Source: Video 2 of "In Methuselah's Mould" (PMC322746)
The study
The feature reviews research on ageing in yeast, worms, flies, mice and humans. One part covers work on the nematode Caenorhabditis elegans and the gene daf-2, which encodes a hormone receptor similar to those for insulin and IGF-1 in humans. Kenyon's laboratory studies how mutations in this gene affect ageing.

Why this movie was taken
It is one of four clips filming normal worms and daf-2 mutants at day 1 and at day 13 of adulthood. This one shows daf-2 mutants at day 1. The opening title card reads "DAF-2(mu150) ADULT DAY 1". It is a single-view colour video, and no fluorescent marker or stain is mentioned. The article does not state the magnification, scale, frame rate, temperature or culture conditions, and no clock is visible in the two frames checked (first and last). Whether playback is in real time is not stated.

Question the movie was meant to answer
What do daf-2 mutant worms look like, and how do they behave, at day 1 of adulthood?

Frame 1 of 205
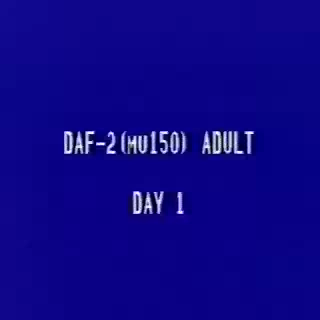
The system is the adult nematode *C. elegans* carrying a mutation in daf-2, the worm's insulin/IGF-1-like receptor. From other work, insulin-like peptides released by neurons and other tissues activate DAF-2, which signals through the PI3-kinase AGE-1 and AKT kinases to keep the FOXO transcription factor DAF-16 out of the nucleus. When daf-2 activity is reduced, DAF-16 enters nuclei and switches on stress-resistance, metabolic and proteostasis genes, and the animals live about twice as long as normal.

The readout is the whole animal, above all its movement. A worm crawls when motor neurons along its nerve cords contract dorsal and ventral body-wall muscle alternately, sending bends along a body kept stiff by internal pressure and cuticle. In ageing worms muscle and neuromuscular function decline, so posture and crawling report physiological age. Day 1 sets the young-adult baseline against which the day-13 mutants and normal worms can be judged; a young mutant that already moved unusually would point to a direct effect of daf-2 on behaviour rather than ageing.

No worm is visible yet: the title card gives only genotype, allele mu150, and age, so the animals' posture, vigour and tissue condition remain unknown.

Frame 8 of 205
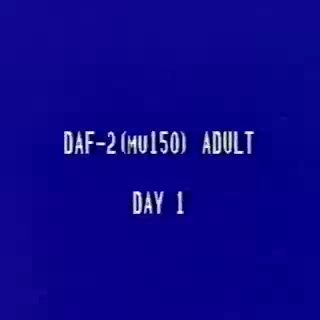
The worms have not yet come into view, so this interval says nothing about how the daf-2 mutants look or move; the title card naming genotype and age simply stays up, and its unchanged state should not be read as an inactive animal. The expectation set out earlier, that a day-1 adult's crawling will show whether reduced DAF-2 signalling alters behaviour before ageing begins, remains untested.

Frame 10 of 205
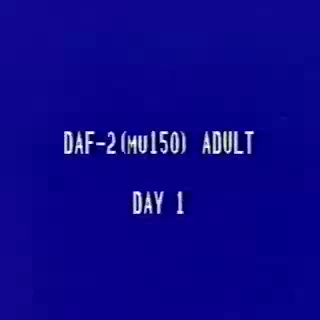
The day-1 daf-2 adults are still out of view behind the title card, so this interval adds no evidence about their posture, crawling or tissue condition. Whether weakened DAF-2 signalling already changes how a young adult moves, before ageing could contribute, stays open until a worm appears.

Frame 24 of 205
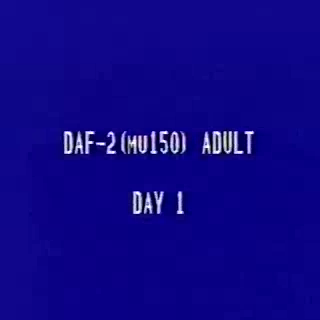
The daf-2 mutants have still not been shown: the title card giving genotype and day 1 of adulthood stays up throughout, so no posture, crawling or tissue condition can be read from this interval. The worms' behaviour at this age, and whether reduced DAF-2 signalling affects it directly, therefore remains unknown until the first animal appears.

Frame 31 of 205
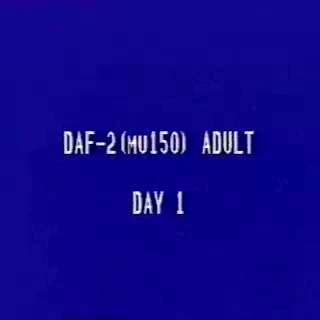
The day-1 daf-2 adults remain out of view: the title card naming genotype and age is unchanged over this interval, so nothing can yet be said about their posture, crawling or tissue condition. The faint mottling around the lettering is video noise, not worms or their tracks. Whether reduced DAF-2 signalling alters movement in a young adult is still untested, and the first footage of an animal will be the first evidence.

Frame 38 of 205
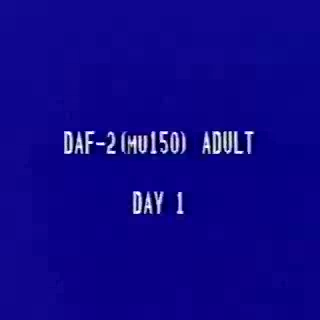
The day-1 daf-2 adults have still not appeared: the title card stating genotype and age holds unchanged through this interval, so it offers no evidence about the mutants' crawling, posture or tissue condition. Nothing here supports or weakens the earlier idea that reduced DAF-2 signalling might alter a young adult's behaviour before ageing could contribute; that must wait for the first view of a living worm.

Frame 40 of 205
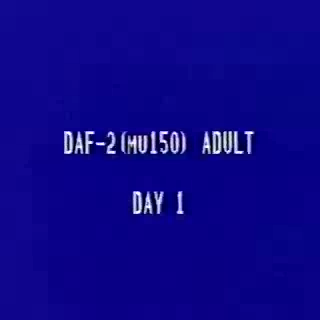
The daf-2 mutants are still not on view: the title card naming genotype and day 1 of adulthood persists unchanged, so this interval reveals nothing about how the young adults crawl, hold their bodies or maintain their tissues. The question of whether reduced DAF-2 signalling affects movement this early in adulthood stays where the earlier notes left it, with no evidence yet for or against.

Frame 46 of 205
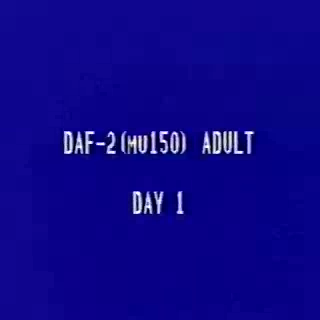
The day-1 daf-2 adults are still hidden behind the title card, which does not change over this interval, so there is no new evidence on their crawling, posture or tissue condition. Whether reduced DAF-2 signalling already alters a young adult's movement remains untested until a worm is shown.

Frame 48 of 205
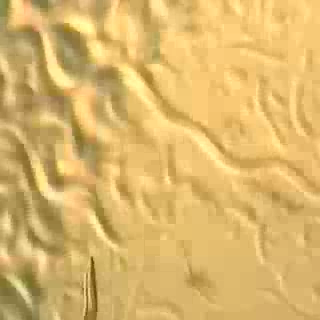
The day-1 *daf-2* mutants' surroundings are now in view, and the sinuous grooves crossing the surface are probably crawling tracks. A worm pressed down by the water film around it leaves a wake through agar and bacterial food, so each groove records the dorsal-ventral bends that propelled an animal. The long, smooth, wavy track suggests that a worm has travelled here with coordinated undulation, although it cannot show when, how fast or which animal made it. The crowded, deeper furrows alongside probably mark thicker bacterial lawn or repeated passage.

A tapered body with a sharp double outline, one end of a worm, lies at the edge of the view beside these furrows; too little is visible to tell head from tail. Its tip advances by a fraction of its own width between the first two live frames while the tracks stay put. That suggests it is already moving, but one step cannot establish crawling or show whether reduced DAF-2 signalling affects it.

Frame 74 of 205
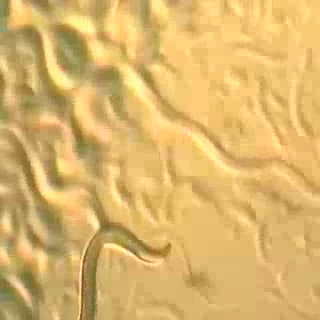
The day-1 *daf-2* mutant is crawling. Its leading end advances steadily to the edge of the furrowed area, bends sharply away, then curls the opposite way at the tip. The first bend stays almost fixed on the agar while more body slides through it, showing that the wave travels rearward along the worm and grips the surface with little slip.

In other work, motor circuits near the head start each bend, and stretch-sensitive motor neurons copy it segment by segment, contracting muscle on one side while GABA neurons relax the other. That machinery is evidently working here, so this *daf-2* mutation has not paralysed the young adult. The leading end is probably the head steering, perhaps in response to touch or food: it makes each new bend, and the body behind repeats it. Without a time scale, vigour cannot be compared with normal worms.

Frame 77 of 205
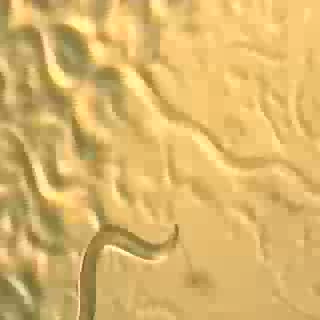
The mutant's head is deepening the bend it has just begun, while the body behind keeps following through the first bend, which holds its place on the agar. The tip swings from pointing ahead to pointing almost crosswise and moves on by about one body width, so the worm turns without interrupting its crawl. Muscle on the inside of the curl is presumably shortening while the opposite side relaxes.

The leading end narrows to a fine tip, but both ends of a worm taper, and coarse video makes it look thinner still. Its movement is more telling: this end again makes the new bend before the rest of the body does, as a steering head should, and nothing slides backward. In other work, dorsal and ventral head muscles driven by head motor neurons such as SMD set the direction of a forward crawl (PMC6010301). Bending remains well coordinated in this young *daf-2* adult.

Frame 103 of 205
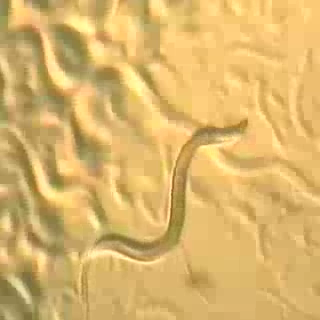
The young *daf-2* mutant keeps crawling forward: its whole body has now been drawn into view, with the slender tail trailing and leaving a fine groove that is probably its fresh track.

The head sweeps out of its curl, straightens, bends the other way as it crosses the old furrow, then flicks back at the tip. Meanwhile the two earlier bends hold their places on the agar as successive body segments pass through them from head to tail, so muscle force becomes forward travel with little slip. In other work, AVB interneurons and B-type motor neurons drive this forward wave. The worm advances by well over half its length without an obvious pause, so reduced DAF-2 signalling leaves sustained, coordinated locomotion intact here; absolute speed remains unknown.

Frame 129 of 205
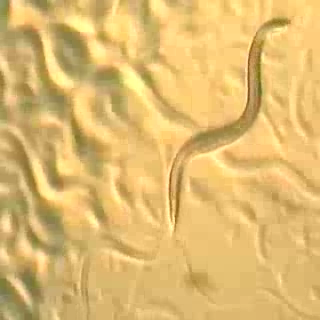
The young *daf-2* mutant keeps crawling forward, advancing by nearly half its length without a visible pause and moving farther from the heavily furrowed area. The head first turns sharply, lengthens into a nearly straight run, then flexes the opposite way: about half an undulation. Dorsal and ventral head muscles have presumably exchanged contraction and relaxation, each starting a bend that the body inherits.

The bend once made by the head now lies around mid-body at nearly the same place on the agar. The tail meanwhile slides out of the oldest bend and leaves a matching curved groove, confirming that these tracks are worm wakes. Such close following means the groove resists sideways slip and converts muscle force into thrust. Muscle and motor circuits therefore remain coordinated along the whole body at day 1; speed relative to normal worms is still unknown.

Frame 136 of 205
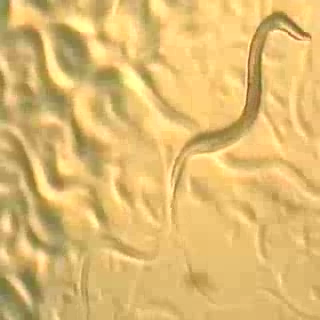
The mutant is beginning its next forward wave: its head briefly reaches ahead, then hooks strongly to one side, while the rest of the body keeps its curves almost in place on the agar. Muscle on the inside of the new bend is presumably contracting as the opposite muscle relaxes. The advance is small, roughly a tenth of body length, so steering changes more than position.

The extreme tip also flicks one way and then slightly back on top of this larger bend. Such independent tip movement fits a head probing the surface and strengthens the forward-crawling reading; in other work, dedicated head motor neurons such as RMD drive small foraging movements. At the other end, the slender tail slips forward and its old position becomes a faint groove, although coarse video blurs the exact tip. Head steering and whole-body propulsion therefore remain coordinated in this young *daf-2* adult.

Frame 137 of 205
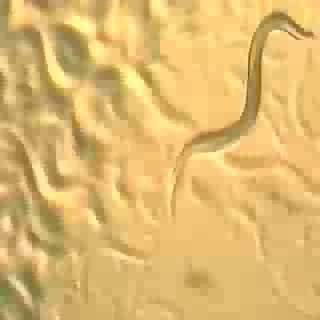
The mutant holds essentially the same posture over this single-frame step: its body bends keep their places on the agar, and the head stays hooked to one side. The extreme tip sits slightly farther out and is perhaps less sharply flexed, which would fit continued forward creep or a small foraging movement of the head. The shift is too small to count as a new steering event, and so brief a hold is not evidence of a pause.

The worm's interior looks paler, and the tail tip and its fresh groove fade, but the whole scene coarsens at the same moment through video compression. These changes therefore say nothing about gut contents, tissue condition or tail movement. The earlier reading of coordinated forward crawling in this young *daf-2* adult stands, neither strengthened nor weakened.

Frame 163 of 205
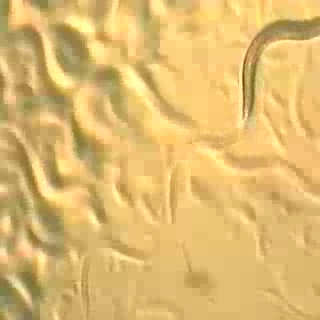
The young *daf-2* mutant keeps crawling forward, carrying its head out of view while its tail slides through the two rear bends. Just before it disappears, the head lifts out of its hook and starts to bend the opposite way, so the next half-wave has begun. The tail advances by nearly half a body length with no clear pause, and its curved grooves stay behind. Each rear segment has therefore followed almost the path of the one ahead, so the bending wave still reaches the tail, and muscle and motor neurons along the visible body remain coordinated.

The front bend is less faithfully copied. The tight hook opens into a broader curve of roughly a right angle as the thicker mid-body enters it, and the body drifts sideways by somewhat under half its width. Part of that hook was thus probably brief steering, already being undone by the head's counter-bend. The thicker, stiffer trunk may also resist so tight a curve.

The run covers about as much ground as an equally long earlier stretch, so the mutant shows no sign of flagging, although true speed remains unknown.

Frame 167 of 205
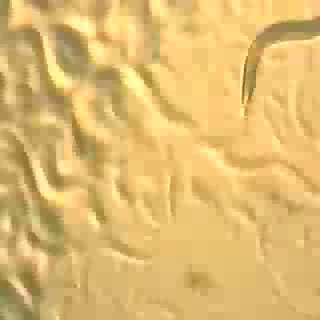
The young *daf-2* mutant keeps creeping forward, its tail drawn along the line the body already occupies by a little under one body width. The step is small but goes the same way from moment to moment, with no reversal or clear pause. The right-angle bend ahead of the tail stays almost fixed on the agar while slightly slimmer posterior segments enter it, so the bend is still being handed toward the tail. The rear muscles are probably holding this curve by contracting on its inner side, while thrust from the body farther ahead, now out of view, helps pull the tail along.

The tail itself stays nearly straight and shows no sideways flick, as expected if it follows passively with little slip. The paler body and fading track in the last moment come from video compression, so they say nothing about tissue condition. The reading of sustained, coordinated forward crawling stands.

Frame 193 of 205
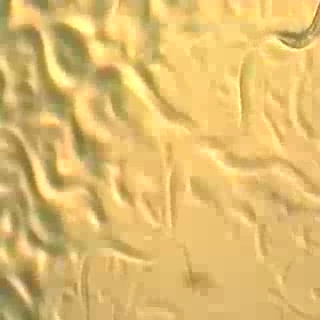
The young *daf-2* mutant crawls almost out of view, and the rear of its body reverses its curvature as the next half of the bending wave reaches it. The tail first slides quickly out of the right-angle bend, leaving a curved groove where that segment lay. The visible posterior then straightens and sags into a bend the opposite way, close to where the head began such a bend just before leaving view. The rear is therefore probably taking up a turn that the head started. The visible tail end seems to slow, but it did so at earlier bends too, where its pale tip is hard to follow, so true slowing is not shown.

Muscle that was shortened on the inside of the first curve has presumably relaxed as the opposite side contracted, the handover that cholinergic and GABA motor neurons coordinate in other work. My passive-towing reading for the tail now looks incomplete, because the posterior probably bends actively too.

This part of the body also shifts sideways by about half a body width, adding to the drift that began as the mid-body entered the hook. Some slip, or pull from the unseen front, could explain that. The forward run continues without visible reversal.

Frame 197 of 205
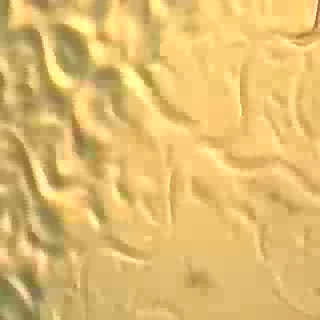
The young *daf-2* mutant keeps crawling forward and drawing its tail out of view. The slender rear slides along the newly reversed bend by somewhat under one body width, though its pale tip is hard to place. The lowest part of this curve now stays almost fixed on the agar as thinner segments enter it, so the sideways drift has stopped and the rear is again following the body's path closely. Muscle on the inner side of the new curve is probably holding its contraction while the groove resists sideways motion, turning force from the body ahead into forward travel.

The visible end moves a little less than over an equally short stretch soon after the head left view, but the uncertain tip could account for the difference. The tail shows no backward movement. Its sudden paleness at the end is a compression effect, not a change in tissue.

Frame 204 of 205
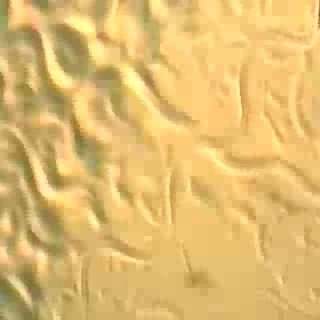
The young *daf-2* mutant draws the last of its tail almost out of view, still moving forward. The slender rear slips off its final visible bend in steps that all go the same way, until only a sliver remains at the edge, and a curved groove stays where the bend had been pressed into the agar. The tail thus leaves along the path the body had already taken, with little sideways slip, which fits the close following in the last note. The wave of alternating muscle contraction is probably still being passed to the rear, though too little body is left to show it. The sharpening of the old furrows is video refresh, not new tracks.

Across the clip, this one day-1 adult made a sustained, coordinated forward run with no clear reversal or long pause. In other work *daf-2* mutations reduce motility even in young adults (PMC8463539), and slow movement on food in the e1370 allele may reflect a preference for food rather than weakness (PMC4656132). Here no gross defect appears, but subtler slowing needs the normal-worm clip and a time scale.

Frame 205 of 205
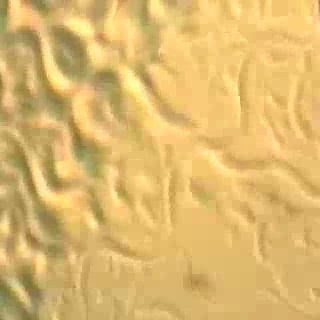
The young *daf-2* mutant has now all but left view: the dark sliver of tail at the edge shrinks to a faint trace over this single-frame step, which fits the tail still being drawn forward, though so small a remnant cannot show speed or bending. The curved groove behind it also looks fainter, but the whole scene softens at the same moment through video compression, so the agar has probably not recovered its shape. The old furrows keep their positions, and no other worm appears among them.

The clip therefore ends with the conclusion of the last note unchanged. One day-1 adult with reduced DAF-2 signalling kept its motor circuits and body-wall muscle coordinated through a continuous forward run. Whether its ageing is slowed cannot be seen here; that needs comparison with the day-13 mutants and with normal worms at both ages.

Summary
DAF-2 is the worm's insulin/IGF-1-like receptor; in other work, reducing its activity frees the FOXO factor DAF-16 to act in the nucleus and lengthens life. Crawling reports the state of the system: motor neurons alternately contract dorsal and ventral body-wall muscle, bends pass along the body, and the agar resists sideways slip.

The title card holds to frame 46, and live footage starts at frame 47. One mutant then enters beside the furrowed area, head first. Its head steers through sharp bends (frames 53–77), and its whole body is in view by frame 103. It crawls forward by well over half its length in frames 77–103 and nearly half in 103–129, its bends staying almost fixed on the agar as successive segments pass through them. The head hooks to one side (132–136), starts to bend back and leaves view (137–140). The rear reverses its curvature by 193, after a gradual sideways drift. The tail is almost gone by 204–205, leaving a groove. Forward travel shows no clear reversal or long pause. Playback speed is unknown, so only frame numbers can serve as times.

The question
The movie answers the question partly. One day-1 *daf-2* adult looks slender and smoothly outlined, with tapered ends and a darker interior, probably mostly gut (frames 77, 163). It behaves as an active, coordinated forward crawler: it steers with its head, passes bends toward its tail and leaves closely matching tracks (frames 103–163, with the exit in 193–205). Gross paralysis or incoordination is therefore absent in this animal.

The companion clips give some context. The normal day-1 worm also crawls forward in a wave, with shallower bends: its track is about 1.1 times the straight-line distance, against about 1.24 for this mutant. The day-13 mutant still crawls freely, whereas the day-13 normal worms barely leave the spot. With one or two worms per clip and no stated time or size scale, none of this shows whether the mutant is slower than normal at day 1, what its tissues look like in detail, or how typical the slower ageing is.

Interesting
1. The head's tight hook opens into a broader curve as the mid-body enters it (frames 136–163), while the head itself starts to bend back at 137–140. Brief head steering may not be fully copied, or the thicker trunk may resist bending. I am fairly sure of the change, unsure of the cause. Curvature tracking with calcium imaging of head and body muscle, in mutant and normal worms, could separate these.

2. The body drifts sideways at this same bend by about one body width in all (136–190), half of it before the rear reverses its curvature, then follows its path closely again. Because the drift starts before the reversal, loss of grip during the muscle handover is not a full explanation; pull from the unseen front or unbending of the trunk may contribute. Confidence is moderate; filming whole worms on agar of different stiffness would test it.

3. The worm turns away at the edge of the furrowed area (53–65) and crosses an old groove instead of following it (91–103). If the furrows mark thick bacterial food, this could be roaming, although in other work *daf-2(e1370)* worms prefer food to exploration (PMC4656132); chance is equally possible. Confidence is low. Tracking many *daf-2*, *daf-16; daf-2* and normal worms on mapped lawns would test whether insulin signalling affects leaving.

